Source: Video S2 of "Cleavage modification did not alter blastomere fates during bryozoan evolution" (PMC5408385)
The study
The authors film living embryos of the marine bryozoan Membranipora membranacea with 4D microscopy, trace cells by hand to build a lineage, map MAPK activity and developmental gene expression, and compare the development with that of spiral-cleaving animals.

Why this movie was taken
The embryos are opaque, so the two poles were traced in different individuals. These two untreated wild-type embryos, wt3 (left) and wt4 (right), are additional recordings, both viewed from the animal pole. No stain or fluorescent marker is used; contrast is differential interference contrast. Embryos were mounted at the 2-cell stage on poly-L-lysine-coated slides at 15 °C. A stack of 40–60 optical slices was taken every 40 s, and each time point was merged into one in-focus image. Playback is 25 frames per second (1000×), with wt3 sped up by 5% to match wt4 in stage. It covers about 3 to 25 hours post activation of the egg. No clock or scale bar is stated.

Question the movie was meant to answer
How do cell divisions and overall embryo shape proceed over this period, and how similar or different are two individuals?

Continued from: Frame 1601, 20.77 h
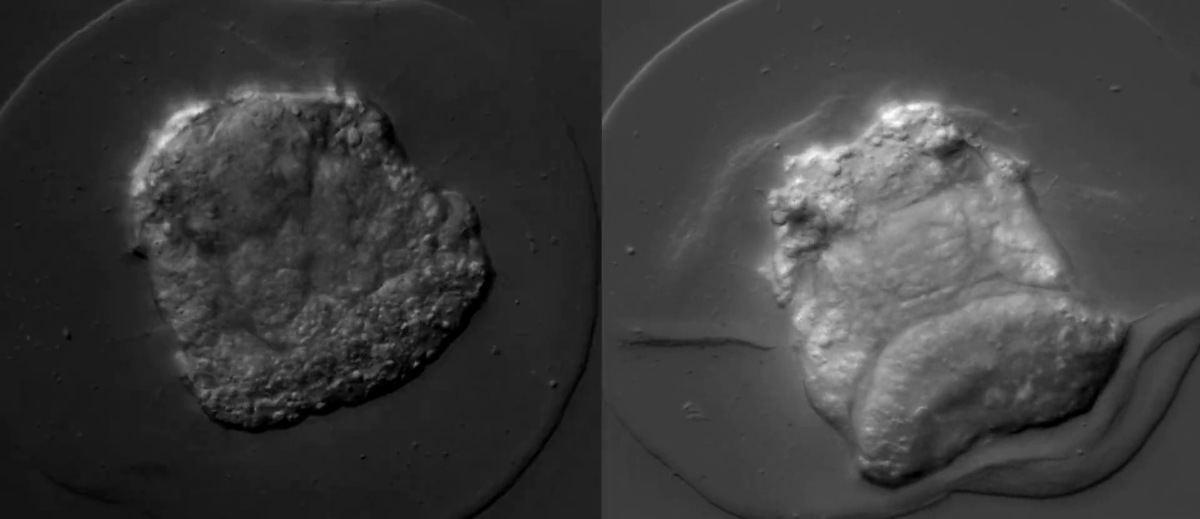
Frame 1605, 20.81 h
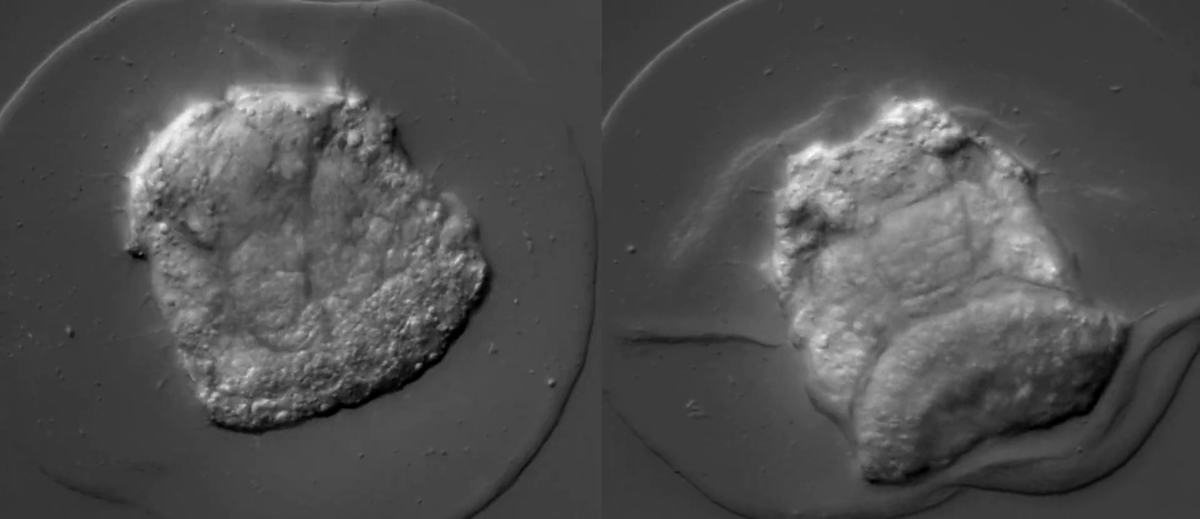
Neither embryo changes its overall form in these two minutes or so. wt4's arched cushion and wt3's broad granular margin keep their outlines, which fits tissue folding over tens of minutes rather than any sudden contraction. The brightening of wt3 includes the surrounding fluid, so it is a change in illumination.

The better contrast shows a straight groove running through wt3's smoother animal field toward a curved inner border. Both are already faintly present at 20.77 h, so they did not form now. The groove could separate two groups of cells around the developing apical disc, or be a fold where the field bends inward; surface shading cannot tell these apart.

Hair-like projections persist along wt3's edge, with a few also visible on its flanks, and some still edge wt4. Their slightly different positions between frames fit moving cilia sampled at different moments, modestly supporting that interpretation, although beating remains unproven. The streaks around wt4 barely move, which makes envelope folds or anchored material more likely than particles carried by currents.

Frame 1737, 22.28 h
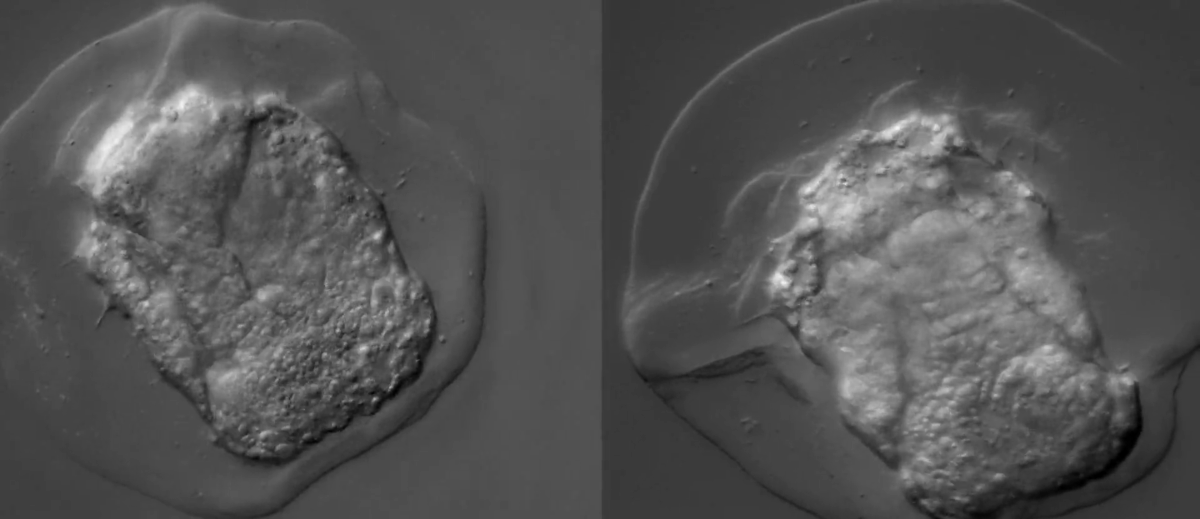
Both embryos are remodelling into longer, narrower bodies. wt3 first narrows by about a tenth by 21.2 h and then lengthens, its length-to-width ratio rising from 1.1 at 20.8 h to about 1.5 at 22.1 h. In another embryo of this study the same stage is described as elongation along the animal–vegetal axis. If that applies here, part of the new length appears because the body is growing along that axis and tipping onto its side, probably with cells exchanging neighbours as sheets bend.

In wt3 the groove in the animal field deepens from about 21.3 h into a steep cleft beside a smooth, rounded lobe. That favours a true fold over the simple cell boundary I also considered. A second cleft opens at the flank by 22.04 h, separating this lobe from a granular bar, while the curved inner border fades. wt4's arched cushion flattens mainly between 21.30 and 21.79 h, merging with the animal field and leaving a rounded swelling at one corner. Its expansion was therefore temporary; relaxing contraction or internal fluid shifts could explain both phases.

wt3's envelope draws in toward the embryo and creases, perhaps softening before hatching or being pulled by attached projections. A tapered spike persists on wt3's flank; it could be bundled cilia or an adhesive strand.

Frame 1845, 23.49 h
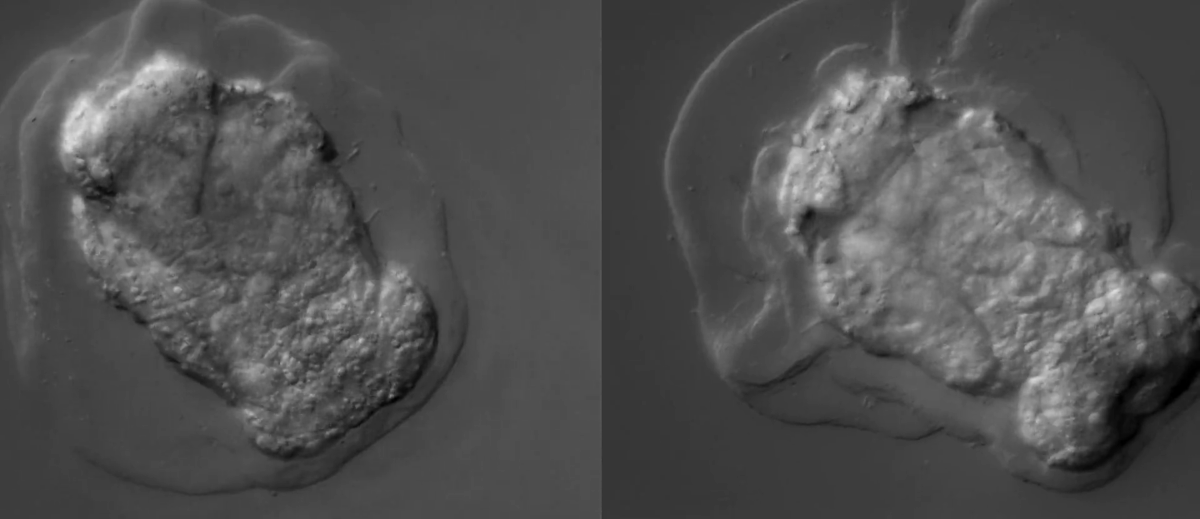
Both embryos are now separating a granular terminal region from the rest of the body, a shared change after hours of differing folds. In wt3 one corner of that end swells and a notch deepens beside it from about 22.68 h, making a shallow waist. wt4 goes further: between 22.88 and 23.09 h its end becomes two rounded lobes behind a deep constriction, while a smooth flank fold gains a tongue-like free edge by 23.49 h. Localised contraction and epithelial bending probably drive this, perhaps shaping larval territories, though squeezing by wt4's close-fitting envelope could exaggerate its waist. wt4 also turns between 22.68 and 22.88 h, but its envelope moves too, so the turn is not growth and the new angle may reveal existing relief.

wt3's animal groove persists, but its flank cleft softens, so that separation was temporary. Cell outlines in its animal field sharpen around 22.88 h, then blur, perhaps as surface tension changes. A comb-like tuft beside wt4's waist at 23.49 h resembles bundled cilia, but beating remains unproven.

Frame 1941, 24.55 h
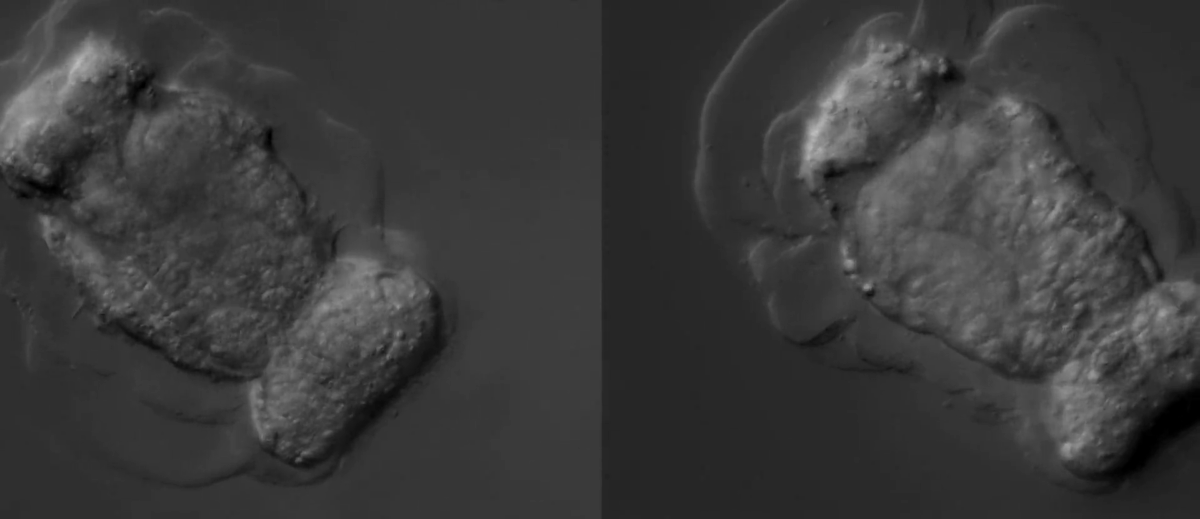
Both embryos are converging on a three-part body: a flat central field between two raised, transverse end pieces. This weakens my emphasis on strong shape differences and suggests that two individuals can reach a similar layout through different transient folds, slightly offset in time.

wt3 catches up with wt4's waist. Its granular end becomes a distinct block behind an increasingly sharp crease, mostly by 24.20 h. The opposite cap rises into a bar from about 23.84 h, its flank notch opening as it shifts outward and lengthens the body. In wt4 that cap also becomes sharply bounded by 23.84 h. The visible part of its far end looks less deeply lobed and more like a transverse block, but some of that end lies outside the view. Actomyosin contraction and bending along the creases probably drive this; the granular end piece may include ciliated-band tissue.

wt4's tongue-like edge flattens after 24.02 h, and wt3's long groove fades by 23.84 h before a shorter one sharpens beside a rounded swelling, so the central field is still remodelling. wt4's tuft does not persist, leaving ciliary beating unproven.

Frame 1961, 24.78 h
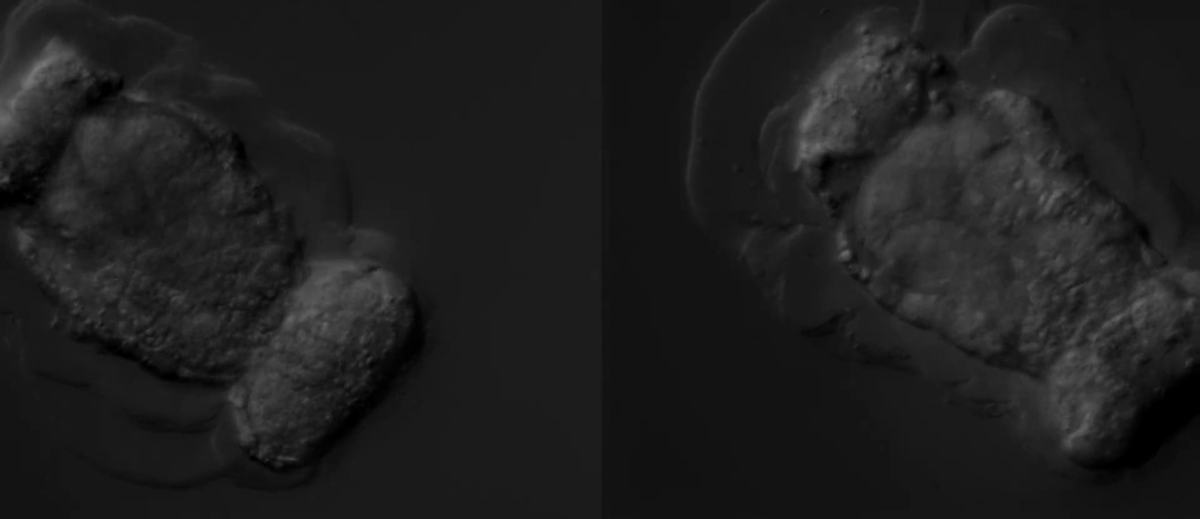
Both embryos keep the three-part body, and the smooth part of the central field next to the cap is still changing in wt3. Its short groove, visible at 24.63 h, has given way within about three minutes to one broad, smooth swelling, with a crease separating it from a raised rim along one flank; only a shallow cleft shows at 24.78 h. Internal pressure with tension around the rim could produce this. wt3 also slides as a unit, so a slight tilt may have revealed relief that was already there, which would suit so quick a change. In wt4 the disc's curved edge beside the cap and the arc within it were present at 24.55 h and stay much the same.

The disc may belong to the developing apical organ region, though no marker identifies it. The dimming is the movie fading out.

Both embryos now share a similar body plan, after regular early cleavage and variable, transient folding. Neither has visibly hatched or become a recognisable cyphonautes, and ciliary beating remains unproven.

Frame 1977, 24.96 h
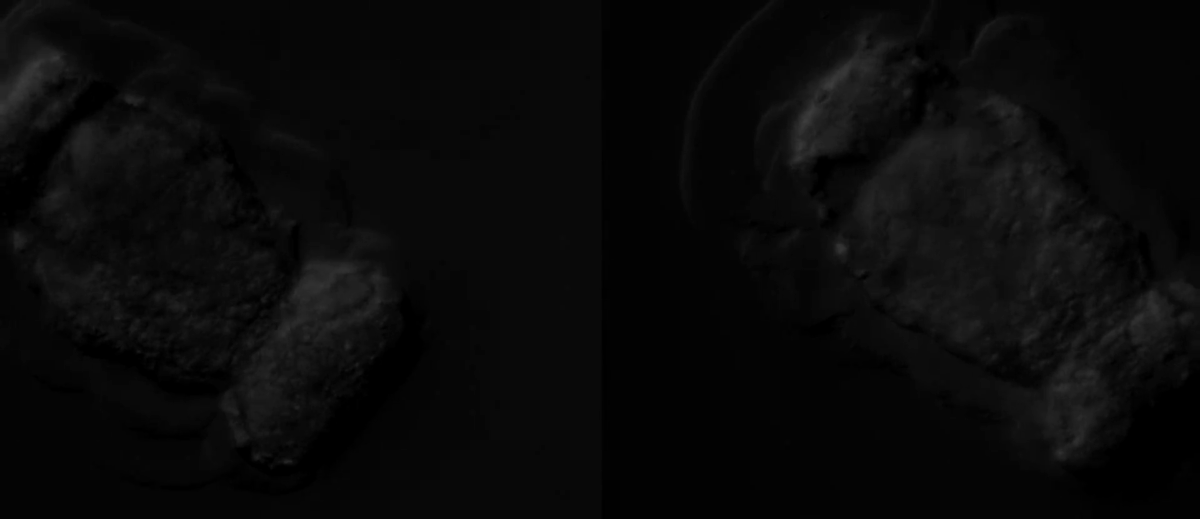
Both embryos hold their three-part body over these last eleven minutes or so, with the end pieces, creases and envelopes in nearly the same places. The folds therefore persist at least this long, as expected of tissue shape held by sustained cortical tension and cell adhesion rather than by a brief contraction. The broad swelling in wt3's central field also keeps its outline, so the quick change before it has not reversed.

The loss of contrast is the movie's fade-out, so it says nothing about the cells. As the light fails, the fine arc inside wt4's smooth disc and the texture of the granular cells become unreadable, and no division or movement can be traced there. Neither embryo visibly hatches, and cilia cannot be judged.

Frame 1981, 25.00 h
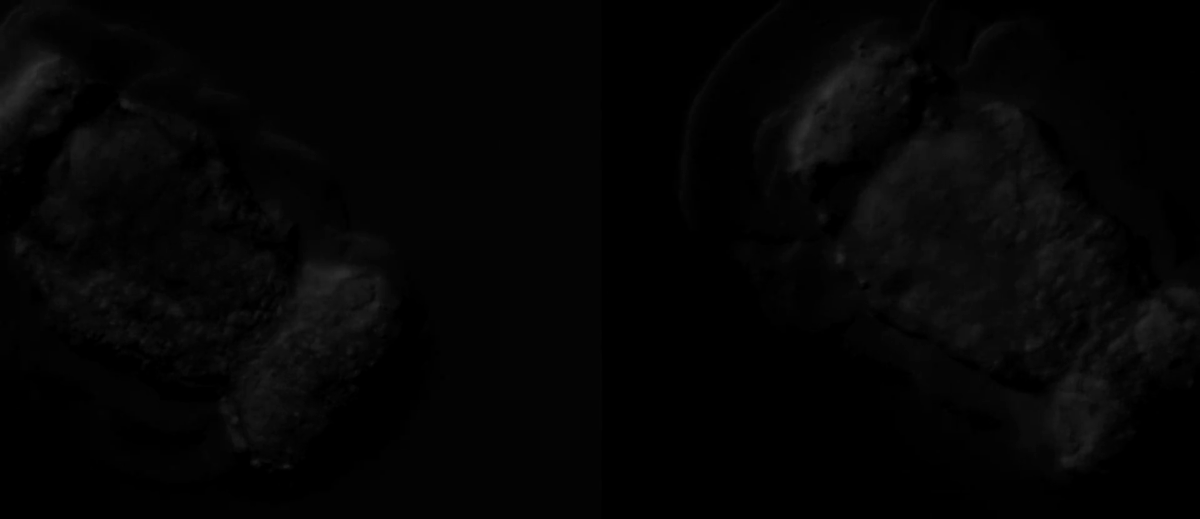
Neither embryo visibly changes in these last two or so minutes. The raised end pieces, the creases that bound them and the central fields all keep their places, and both envelopes still surround the bodies, so neither embryo has hatched. This fits folds that take tens of minutes to remodel and are probably held in between by steady cortical tension and cell adhesion, though so short an interval cannot show that they are permanent.

In both embryos the central field remains smoother toward the cap and more granular toward the far end piece, a regional difference that could reflect cell size, yolk content or surface relief. Faint texture differences in wt4's far end piece are no larger than the fade-out and compression would produce. Divisions and cilia cannot be judged in this light.

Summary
Each embryo subdivides its egg cytoplasm through oriented cleavages, then folds the resulting epithelium. From two cells at 3.00 h, both form four quadrants by 3.27 h, divide again at about 4.25 h, and by 5.3–5.45 h show two mirror-aligned rows of four animal cells with no spiral twist. The 4.25 h division exposes a second tier in wt3 and fits the equatorial third cleavage known in *Membranipora* (PMC5104510), so this is probably the 16-cell stage. Cleavages come roughly 65 minutes apart, and the embryo stretches before the last of these furrows, probably along parallel spindles. Cells repeatedly round up and flatten together, probably as cortical tension rises and falls with the cell cycle. By 8.70 h new marginal cells ring a rounder embryo, and rounding is less synchronous. Both are compact by about 11 h. At 12.84–14.22 h a few broad, smooth animal cells sit within a granular collar; these probably foreshadow the apical disc and the ciliated band. From about 15 h the collar folds into ridges and domes, probably through contraction and cell rearrangement, and several of these disappear. From about 21 h the bodies narrow and lengthen, probably including animal–vegetal elongation, and by 24.2–25.00 h each has a central field between two raised end pieces, still unhatched.

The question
The movie answers this partly. Early divisions are clearly alike: both embryos share the same cleavage planes, the four quadrants (3.27 h) and the two-by-four array (5.45–5.94 h), within a few minutes of each other. From 8.70 h their outlines and local rounding differ. wt3 swells at one flank at 11.6–11.8 h, where the study's lineage tracing of this embryo places a late D-quadrant division. Shape varies most at 16–21 h, when wt4 has two long ridges (18.19 h) and wt3 does not, and they converge on a three-part layout by 24.20–25.00 h. Later divisions cannot be counted, and vegetal divisions and cell internalisation are hidden. wt3 was sped up by 5% to match wt4, so small timing offsets mean little. Tilt affects apparent shape, and two individuals cannot define normal variation.

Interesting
1. Different transient folds precede a similar body layout. Collar mechanics may be flexible while the final pattern is constrained. I am moderately confident, since tilt and timing could contribute and part of wt4's far end leaves the view. Light-sheet imaging of membrane-labelled embryos, with local myosin inhibition or laser cuts, would test it.

2. Blastomeres flatten and round together early, but by 8.70 h different groups do so separately. Cell cycles may be desynchronising by lineage. I am fairly confident of the shape changes, less of their cause. Labelled chromatin and cortical actin would show whether rounding matches mitosis, and cell-cycle inhibitors whether it depends on it.

3. wt3's wide, rounded envelope draws in and creases between about 21 and 23.5 h. wt4's was creased from the start and by then fits closely around the granular end while leaving a gap elsewhere. The envelope may soften before hatching, lose fluid, or be pulled by cilia or adhesive strands as the body lengthens. The change in wt3 is clear but its cause is unknown, and mounting could contribute. Unmounted controls, protease inhibitors, measurements of envelope stiffness and fast imaging of cilia would separate these possibilities.

